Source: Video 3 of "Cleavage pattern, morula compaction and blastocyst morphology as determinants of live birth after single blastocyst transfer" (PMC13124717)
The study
The authors re-examined time-lapse recordings of human embryos from IVF or ICSI that were cultured to the blastocyst stage and transferred singly in one Swedish clinic. They scored the first two rounds of cell division, compaction at the morula stage and blastocyst morphology, and compared these with clinical outcome.

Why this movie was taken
It is one of five example movies illustrating the developmental patterns that the authors score. It shows a single embryo in an EmbryoScope-type time-lapse incubator (37°C, 6% CO2, 5% O2), in greyscale transmitted light with no fluorescent marker. There is one panel, labelled Well 6. The printed clock runs from 0.8 h to 138.9 h; its zero point is presumably insemination, but this is not stated for the movie. The methods give one image every 15 min; the clock and frame count suggest about 20 min between distinct images. No scale bar. Fertilisation method and clinical outcome are not given for this embryo.

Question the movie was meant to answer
How does this embryo divide, how many cells result from each early division and when, and how does it develop afterwards?

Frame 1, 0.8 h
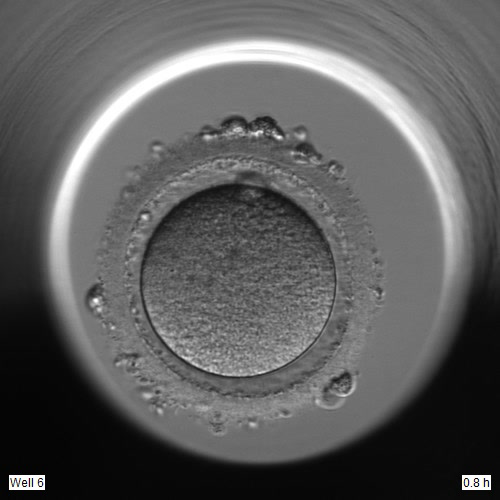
The subject is a single human egg at the start of development, a large cell enclosed by the zona pellucida, the glycoprotein coat that will hold its daughter cells together. Sperm entry normally triggers calcium oscillations that release the egg from metaphase II arrest. It then extrudes a second polar body, and maternal and paternal pronuclei form. The sperm usually brings the centrioles that help organise the first spindle, so one cell should give two, then four, largely on maternal stores until the embryo's own genome takes over around the four- to eight-cell stage. Compaction and a blastocyst follow. The movie tests whether this embryo keeps to that one-into-two pattern, and what follows if it does not.

At 0.8 h the egg is undivided, with a smooth, round outline, evenly granular cytoplasm and no visible pronuclei, as expected this soon after insemination; the dark-to-light gradient is optical, not cytoplasmic polarity. A faint shadow in the perivitelline space, beside a small clear cortical patch, may be an out-of-focus polar body, but I cannot confirm it or count polar bodies. Only remnants of corona cells cling to the zona, so the egg has been stripped of its cumulus. With such early recording, that suggests ICSI, although the method is not stated.

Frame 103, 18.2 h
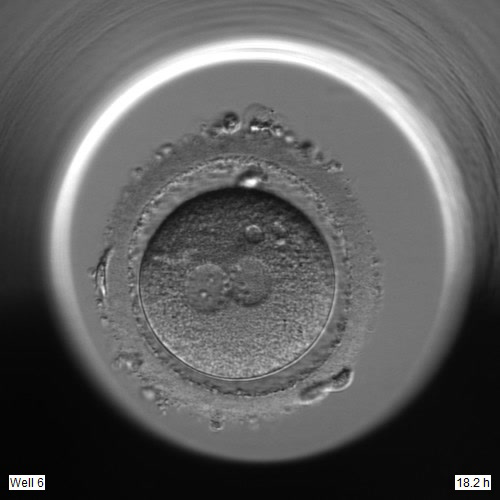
The egg has been fertilised and is now a zygote with two pronuclei, one presumably maternal and one paternal. None is distinct at 6.9 h. By 9.9 h two faint pronuclei lie side by side near the cell centre, and they enlarge and sharpen through 18.2 h as their envelopes import protein and the chromatin decondenses. In other human zygotes, microtubules from the sperm-derived centrosome and dynein bring the pronuclei together, probably while DNA replicates. Small bodies inside them are probably nucleolar precursors. A pale cytoplasmic patch seen at 3.9–6.9 h fades as they form; its identity is uncertain.

The perivitelline body is now clear enough to be called a polar body, though I still cannot count two. Toward it, small round bodies appear in the cytoplasm from about 12.6 h and become clearer. Vacuoles are the likeliest reading, but micropronuclei holding stray chromosomes cannot be excluded. Both main pronuclei remain intact, so the zygote has not yet entered mitosis.

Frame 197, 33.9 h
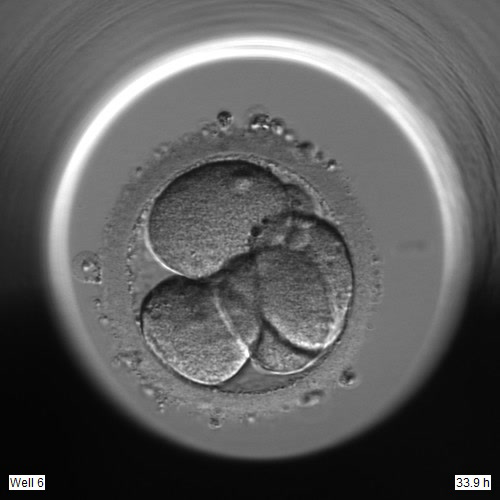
The zygote has divided into two cells and then, within about two hours, into three, breaking the one-into-two pattern. The pronuclei fade at 18.6 h and are gone by 18.9 h, so mitosis has begun. At 20.9 h the cell elongates toward the polar body, and by 21.3 h a cleft separates two cells of similar size. The one nearer the polar body indents at 22.6 h and is two cells by 23.3 h, while its sister stays whole and fragments gather in the cleft. Two-cell human embryos usually wait about 12 h before dividing again (PMC5081708), so there was no time for a normal intervening cycle. A premature second mitosis, or a tripolar spindle driving two furrows in turn, could explain this; no spindle is visible. Either would probably share chromosomes unequally. Other work separates such fast cleavage from instant one-into-three cleavage, which almost never gives a blastocyst (PMC11180787).

The small cytoplasmic bodies outlast the pronuclei by more than an hour, one until at least 20.3 h, which favours vacuoles over micropronuclei.

The cells stay three through 33.6 h. By 33.9 h the larger cell that held back has divided, about 12.6 h after its birth, a normal interval, giving four cells.

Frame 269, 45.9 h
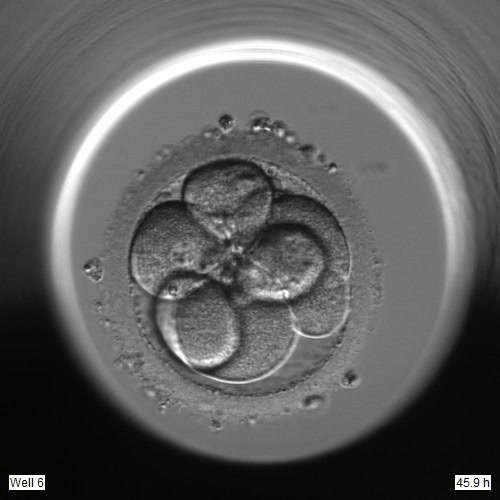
The embryo goes from four cells to six while its lineages fall out of step. Until 36.6 h the four are the two daughters born at 33.9 h and the pair born together by 23.3 h. By 36.9 h one of that pair has split, about 13.6 h after its birth, giving five cells. Its sister, the large cell along one flank, shows no division. One daughter born at 33.9 h lies over the others. It is kidney-shaped by 41.9 h, bends into two lobes at 43.9 h, and is two separate cells by 45.9 h, after a cycle of about 12 h. That is already a third-round division, so the third round has begun before the second has ended. Six cells are now present, plus a small lobe with a vacuole-like body that may be a fragment or a small blastomere; overlap along the flank cell could hide a seventh.

Each of these two divisions looks bipolar, so neither repeats the rapid splitting of the first round. The lag of the flank cell behind its sister probably reflects an unequal share of chromosomes or cytoplasm. In other human embryos, weak early checkpoints let aneuploid blastomeres keep cycling, so continued division does not show that these genomes are balanced. Small fragments persist where the cells meet.

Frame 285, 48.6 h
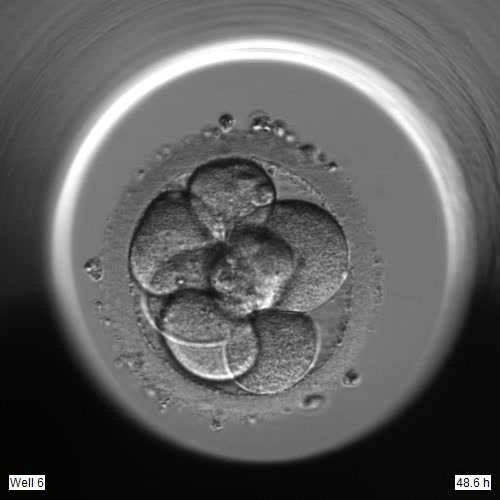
The third cleavage round reaches a second blastomere. The large lower cell is the sister of the one that divided by 45.9 h. It keeps one broad outline through 47.3 h, at 47.6 h is cut into two lobes, and by 47.9 h one daughter stands clear as a smaller, round cell overlapping its neighbour. The other daughter stays largely hidden beneath the cell above it, and by 48.6 h at least three outlines overlap there. The embryo now has about seven cells.

Both sisters were born by 33.9 h, so they cycled in roughly 12 and 14 h, typical for this stage and close together, as expected when two cells share a normal division.

The large flank cell behaves differently. The outline that might have hidden a seventh cell now looks like one smooth blastomere, and I have seen no division in it since its rapid birth by 23.3 h, more than 25 h ago. A long or arrested cycle after an unequal share of chromosomes would fit, but its genome is not shown.

Cell borders remain distinct, so compaction has not started. The small lobe with a vacuole-like body persists; whether it is a fragment or a small blastomere is unclear.

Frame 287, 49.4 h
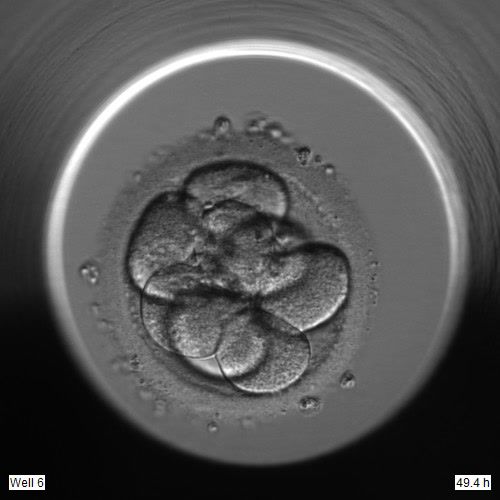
The large flank cell, the straggler of the second round, has probably divided at last, about 26 h after its birth by 23.3 h. The other two of the first three cells took only about 13 to 14 h. At 48.6 h it had one smooth, broad outline. By 49.4 h its outer part is rounder and about a fifth shorter, roughly what halving the volume would produce. A deep notch separates it from a rounded cell nearer the centre, with another rounded edge behind. A contractile actomyosin ring closing within the hour would explain this and bring the embryo to about eight cells. The focal plane has also moved and central cells have shifted, so overlap is harder to read, and I did not catch the furrow.

The overlapping lower cells remain separate, supporting the earlier count of about seven. A thin, continuous contour now seems to join the small lobe to a larger body beneath, so the lobe is more likely part of a real blastomere than a fragment.

The top cell has flattened and widened, probably pushed by its neighbours. Such easy movement inside the zona suggests that adhesion is still weak, well before compaction.

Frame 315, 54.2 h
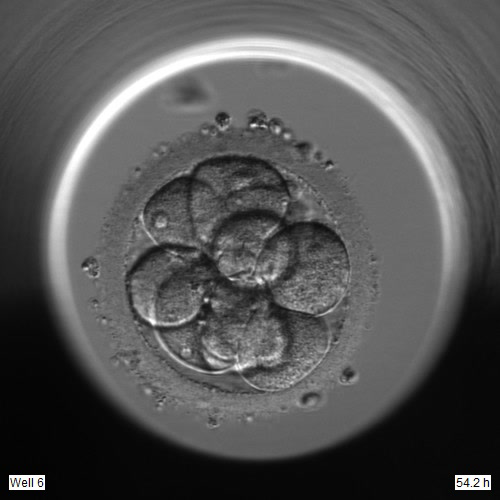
The third cleavage round moves forward in a burst after a quiet spell of about four hours, probably interphase. The large cell on the lobe's side keeps one broad outline through 53.8 h. By 54.2 h two rounder blastomeres with a cleft between them have replaced it, one tucked under the top cell, so it has almost certainly divided. It was born by 36.9 h, so its cycle lasted about 17 h.

The neighbouring lower cell is probably in cytokinesis. It was a smooth sphere from about 51 h, perhaps partly from mitotic rounding, but is now lobed and uneven, as expected when a furrow tightens and the cortex blebs. Distortion by the new daughters could mimic this.

The opposite flank cell keeps the smaller, rounded outline it took at 49.4 h, and a separate rounded cell still overlaps its inner edge. This supports the division inferred then. I count about eight cells at 53.8 h and at least nine now. Borders remain sharp, so compaction has not begun.

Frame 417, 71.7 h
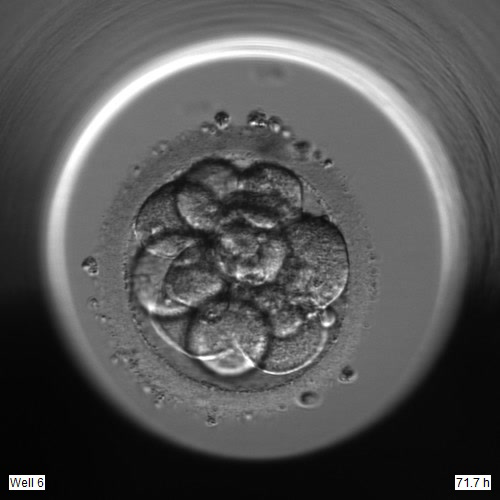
The embryo is still cleaving one cell at a time, while fragmentation grows. The large top blastomere stays whole through 59.8 h, but by 62.5 h at least two smaller, rounder cells occupy its place, so it has almost certainly divided. From then to 71.7 h its cells mostly rearrange. I count at least ten, perhaps twelve, with overlap obscuring the centre.

The large flank cell shows no division throughout, suggesting a long or arrested cycle. In other human embryos, aneuploid blastomeres may stall around genome activation, but long cycles are also common then.

Small anucleate-looking bodies appear between the flank cell and the lower cells by 59.8 h, then build into a cluster. Local cortical blebbing is the likely source, probably cytoplasm shed around disturbed divisions. The lobed lower cell became one rounded cell, so the cytokinesis I suggested at 54.2 h is uncertain; it may have failed or shed fragments.

Most outer borders remain sharp, so compaction has not clearly begun.

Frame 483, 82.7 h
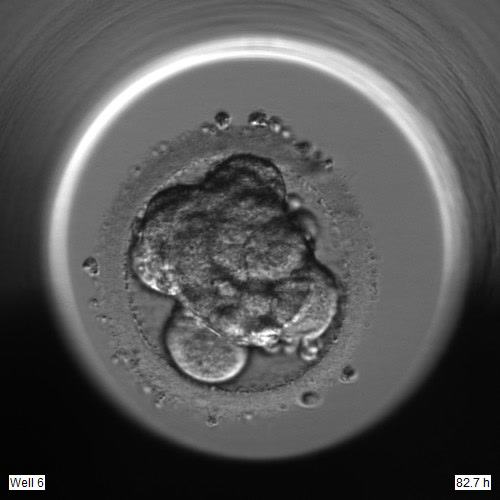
The embryo is compacting, but only partially: most blastomeres are pulling into one mass while at least one large cell is left out. Until 75.4 h the cells still have sharp borders, and extra small outlines beside the flank cell and among the lower cells suggest more cleavage, though overlap prevents a count. From 77.1 h borders blur and contacts flatten, and by 79.1–81.1 h the mass draws away from the zona. In other human embryos, rising actomyosin tension at the outer cortex drives this, with E-cadherin holding cells together.

As the mass retracts, a smooth, round cell emerges beside the lower cells, first as a rim and by 82.7 h almost whole. Its roundness suggests weak adhesion; elsewhere, cells with low contractility or adhesion are also excluded. In other human embryos, cells left out at compaction after abnormal early mitoses often lack many chromosomes (PMC5575028). This one could be aneuploid too, but its genome is not shown. Fragments also stay outside, and bulging lobes suggest compaction is incomplete.

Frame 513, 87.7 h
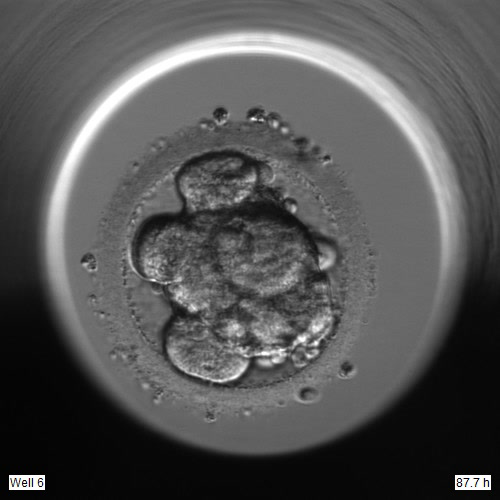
The embryo is sorting its cells rather than finishing compaction: a tighter core persists while more blastomeres bulge out of it. At 83.7 h several smaller outlines replace the broad lobe on the side above the excluded cell, which suggests recent division, though shifting overlap could mimic it. By 86.1 h one cell there has rounded up. The top lobe stays broadly attached until then, but by 87.1 h deep notches undercut it, and by 87.7 h it is a distinct rounded cell with a small body beside it.

Cells with low cortical tension or weak adhesion are probably being squeezed out by a more contractile core, as in other embryos. Mitotic rounding could also loosen contacts temporarily, so these two cells may yet rejoin.

The first excluded cell now looks less spherical and overlaps the mass more broadly, so its exclusion may not be final. Fragments remain outside, and no blastocoel is visible.

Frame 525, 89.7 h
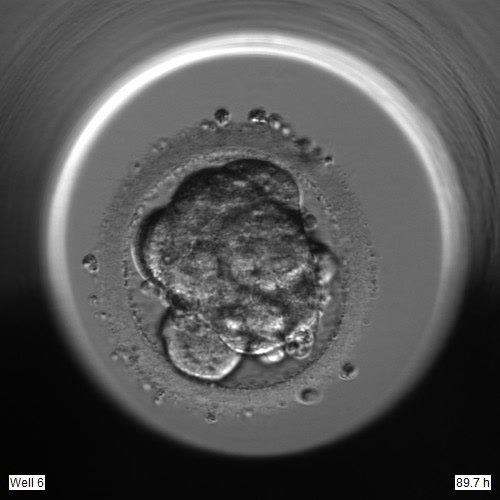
The embryo is compacting again: the two blastomeres that bulged out are being drawn back into the mass, so their exclusion was temporary. Beside the rounded top cell a second cell appears by 88.1 h, and by 88.7 h a sharp border separates the two. The top cell may have just divided, which would favour mitotic rounding over sorting as the reason it bulged. However, it is hardly smaller at first and I saw no furrow, so a neighbour sliding into view is also possible.

From 88.7 h both cells flatten against the core, the notches around them and the flank bulge become shallow, and by 89.7 h the border of the round cell over the core has blurred. This probably reflects widening adhesive contacts and renewed cortical tension after mitosis.

The first excluded cell keeps its rounded shape and clear border. It and the fragments remain outside, so compaction is still partial, and no blastocoel is visible.

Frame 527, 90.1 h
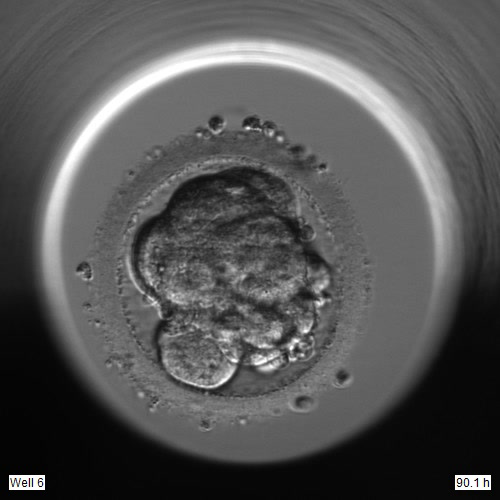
The embryo continues to compact, with little other change in about 25 minutes. On the side away from the excluded cell, the blastomeres keep flattening together: the notch between the top cell and its neighbour has almost gone, leaving a nearly continuous outer contour. This supports the earlier reading of widening contacts and renewed cortical tension, although faint internal borders show that the cells are not fully blended.

Beside the excluded cell, the lower mass keeps its smooth, curved rim. The small, bright lobes with dark clefts inside and below it were already present at 89.7 h, so they are probably overlapping cells and fragments seen from a slightly changed view, not a blastomere newly dividing. This half of the embryo is less evenly packed than the other, but it is not visibly loosening.

The excluded cell stays whole and rounded. The rim has drawn back slightly across it, so a little more of its edge is exposed, which weakens my suggestion at 87.7 h that it was being drawn in. No blastocoel is visible.

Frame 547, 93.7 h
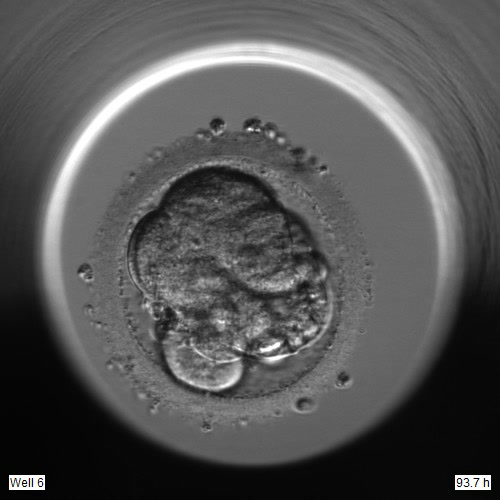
The embryo appears to be spreading its outer cells over material that compaction had left outside. On the fragment-bearing flank a thin, smooth edge appears beyond the small lobes by 91.1 h and extends round them. By 93.3–93.7 h it forms a continuous contour from that flank almost to the excluded cell, with most of the fragments and lobes apparently inside it. An outer blastomere probably flattened as its adhesive contacts and actin-driven edge advanced; in other embryos, outer cells can also take up fragments. A swelling bleb or early fluid accumulation could push out a similar edge, but I see no definite blastocoel.

Inside the mass, a large rounded cell keeps a sharp border from 91.8 h, so compaction is still uneven. The excluded cell stays whole, but a curved edge of the mass now overlaps more of it; overlap alone does not show reintegration.

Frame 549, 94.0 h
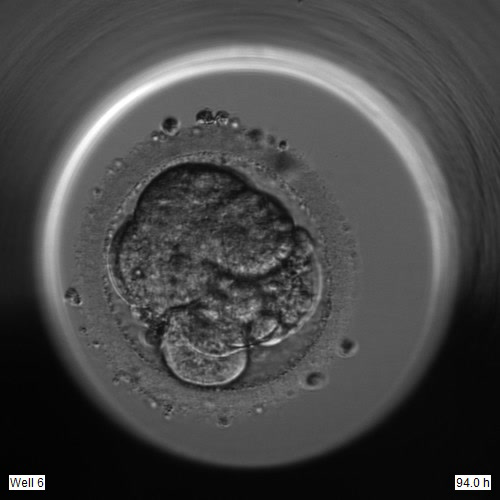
The embryo shows little clear development in this interval. It has mainly rolled inside the well, because its cells, the zona and the attached corona remnants all turn the same way. That is passive movement, perhaps from handling, so changes in overlap now partly reflect a new viewing angle.

The new angle does test earlier readings. The thin, smooth contour around the fragment-bearing flank persists, with small rounded bodies still inside it, which supports a real enclosing surface, probably a spread outer cell, over a chance alignment of edges. The excluded cell now shows its dark border continuing beneath the mass, while the curved edge of the mass still crosses it. Two intact outlines crossing fit cells lying at different depths, so the greater overlap at 93.7 h is not evidence of reintegration.

The large rounded cell, now more exposed at the outer contour, keeps a deep cleft below it, so compaction remains uneven. No blastocoel is visible.

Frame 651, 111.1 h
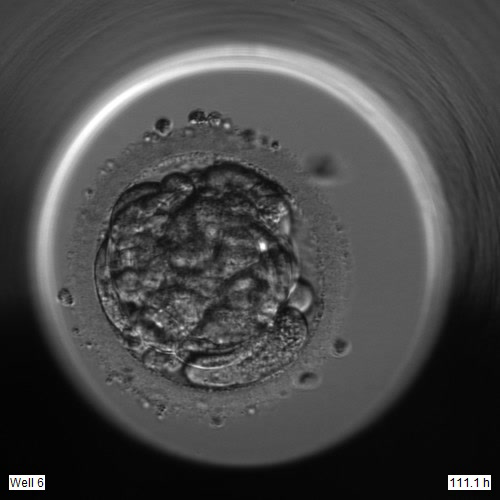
The embryo is probably passing from a partly compacted morula to the start of cavitation, though no blastocoel is distinct yet. At 99.7 h a thin, smooth contour bulges on the fragment-bearing flank, but by 102.7 h it has drawn back. By 108.1 h a rounder, thin-edged contour encloses most of the lower mass, and by 111.1 h the interior is a patchwork of smaller outlines, suggesting further divisions. In other embryos, outer cells seal with tight junctions and pump sodium inward so that water follows; early leaks could explain a bulge that retracts. Outer-cell spreading without fluid remains possible, since the mass is rounder but hardly larger.

The large rounded cell gains a second, outer contour from 102.7 h, and by 111.1 h its own border is lost among its neighbours, so it was probably covered or divided.

The excluded cell stays outside, flattened into a crescent against the zona, probably squeezed by the rounding mass. Small bodies also reappear outside the contour, so the enclosure of fragments inferred at 93.7 h was incomplete or temporary.

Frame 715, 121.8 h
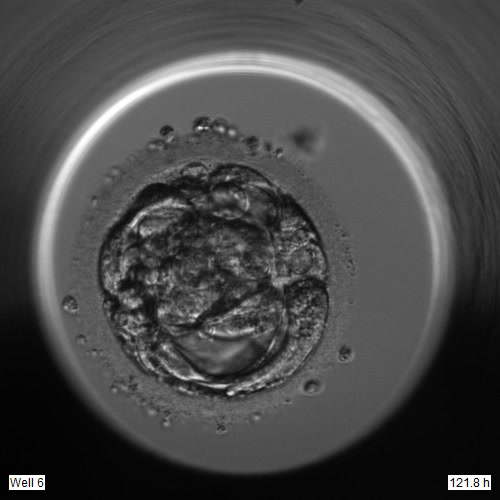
The embryo has begun cavitating, so it is now an early blastocyst, but its fluid does not stay in one place. By 114.1–114.7 h a clear space separates a thin outer layer from the inner mass on the side opposite the excluded cell, and by 116.4 h it is a broad crescent. This fits a sealed trophectoderm pumping sodium inward, with water following. From 117 h that space shrinks, and by 118.1 h it has mostly gone and the outer cells are lobed and thicker, as expected if junctions opened under pressure, perhaps around a dividing cell, and fluid leaked out.

While the first space is still shrinking, a smaller cavity opens beside the excluded cell by about 117.1 h. It is smooth-walled by 121.8 h, with smaller clear pockets elsewhere. The excluded cell keeps its place, so rotation does not explain the shift, and the overlap in time suggests that some fluid passed between pockets inside the embryo.

This strengthens the leak reading of the earlier transient bulge. The excluded cell remains a granular crescent against the zona, outside the new cavity. Inner cell mass and trophectoderm cannot yet be graded.

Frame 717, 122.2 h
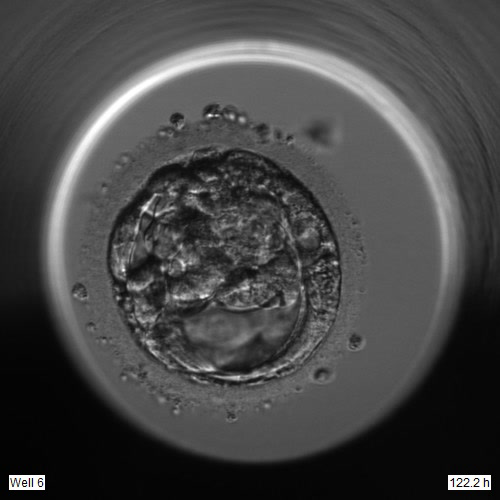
The early blastocyst is refilling, and within about 25 minutes its fluid is gathering into a larger cavity beside the excluded cell. This cavity now reaches further across the embryo, under a mass of cells whose edge has drawn back. The wall facing the excluded cell has moved slightly outward and forms a longer, smoother arc. Continued sodium pumping by trophectoderm, with water following, is the likeliest driver. Smaller pockets may also be draining into it: a clear, rounded pocket near the opposite pole is no longer distinct, though a focus change could hide it. Thin membranes still outline a narrow space on the fragment-bearing flank, so fluid may not yet be in one cavity.

The lobes and clefts at that opposite pole have flattened into a smoother outline against the zona, as expected if pressure stretches a resealed outer layer.

The excluded cell remains a granular crescent outside the cavity, probably squeezed a little thinner by its wall. Inner cell mass and trophectoderm still cannot be graded.

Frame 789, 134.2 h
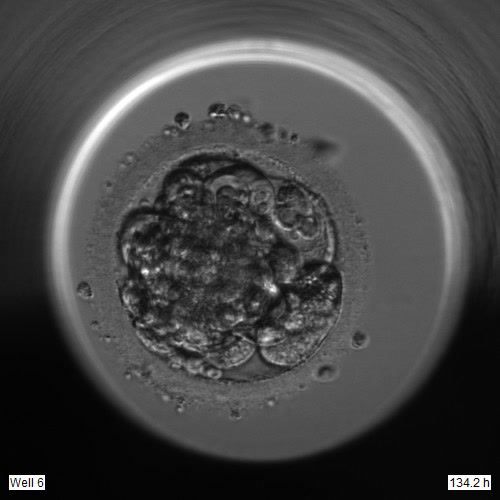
The early blastocyst has lost its main cavity and has not visibly refilled it. The cavity expands until about 123.9 h, when the outer layer lies smooth against the zona. It is already shrinking at 124.2 h, and by 124.9 h its wall has left the zona. A smaller cavity persists to about 127.9 h, then within about 20 minutes gives way to a dense cell mass. Fluid probably leaked through opened junctions faster than sodium pumping could replace it. Six hours later the mass is still dark and lobed, so the trophectoderm has not yet resealed enough, or is not pumping enough, to rebuild a main cavity.

The excluded cell plumps up from its crescent as the cavity shrinks, which supports squeezing by cavity pressure as the cause of its flattening.

Near it, a clear, thin-walled pocket grows from 124.2 h and by 130.2 h holds a granular, lobed body; similar blisters appear at the adjoining pole. Outer cells may be trapping fluid locally around cells or debris, though swelling, dying cells could look alike. By 134.2 h another rounded granular cell bulges beside the excluded one. No distinct inner cell mass is visible.

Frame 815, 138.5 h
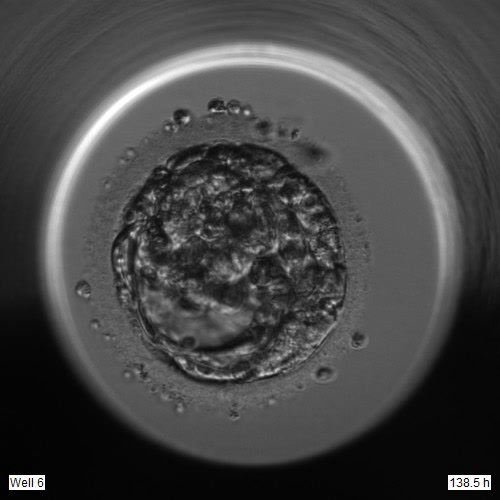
The blastocyst has resealed and refilled, then abruptly begun to lose volume again. From 134.9 h the dense mass spreads toward the zona and clear pockets enlarge. By 136.2–136.9 h a smooth, thin outer layer encloses large fluid spaces, and the lobes and blisters are no longer distinct, probably flattened or merged into the cavity. At 137.5 h the blastocyst reaches its largest size, about 1.3 times the diameter of the egg, and presses on the zona all round. Refilling within about three hours shows that the trophectoderm can still seal and pump.

By 137.9 h, about 20 minutes later, the cavity wall has drawn inward, and by 138.5 h outer cells are thicker and clear fluid is mainly confined to one side, suggesting a partial leak. The excluded cell thins as the cavity fills and thickens at 137.9 h, again fitting pressure from its wall.

A broad, loose cell mass opposite the cavity may include inner cell mass, but has no clear boundary. Rapid cleavage to three cells thus did not prevent blastocyst formation here, though the blastocyst proves neither normal chromosomes nor viability.

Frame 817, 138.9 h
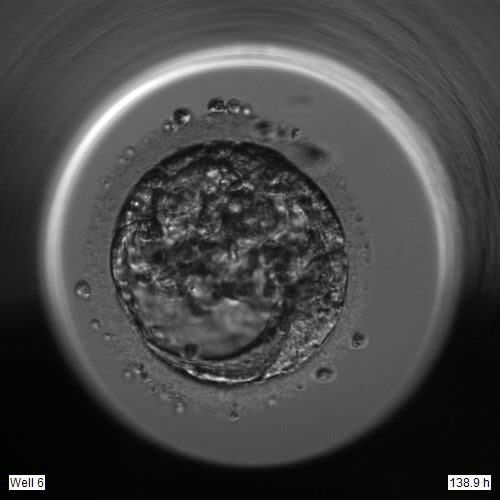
The blastocyst is refilling again, so the volume loss at 138.5 h was brief and partial. Within about 25 minutes its cavity has widened toward the excluded cell, and a small round body on the cavity wall has moved outward with it. The lobed outer cells have flattened into a smooth, nearly circular layer against the zona. Resealed tight junctions and continued sodium pumping, with water following, probably drive this, though relaxing contractile outer cells could contribute.

The excluded cell remains a granular wedge against the zona, now sharply bordered. It is not clearly thinner, so this refilling does not add to the evidence that cavity pressure flattens it. The broad cell mass opposite the cavity may include inner cell mass, but still has no clear boundary.

At the end of the recording, an embryo that went from one cell to two and then three within about two hours, and whose lineages then divided out of step, has compacted partially and formed a repeatedly collapsing blastocyst, still inside its zona. The movie shows neither its chromosomes nor its ability to implant.

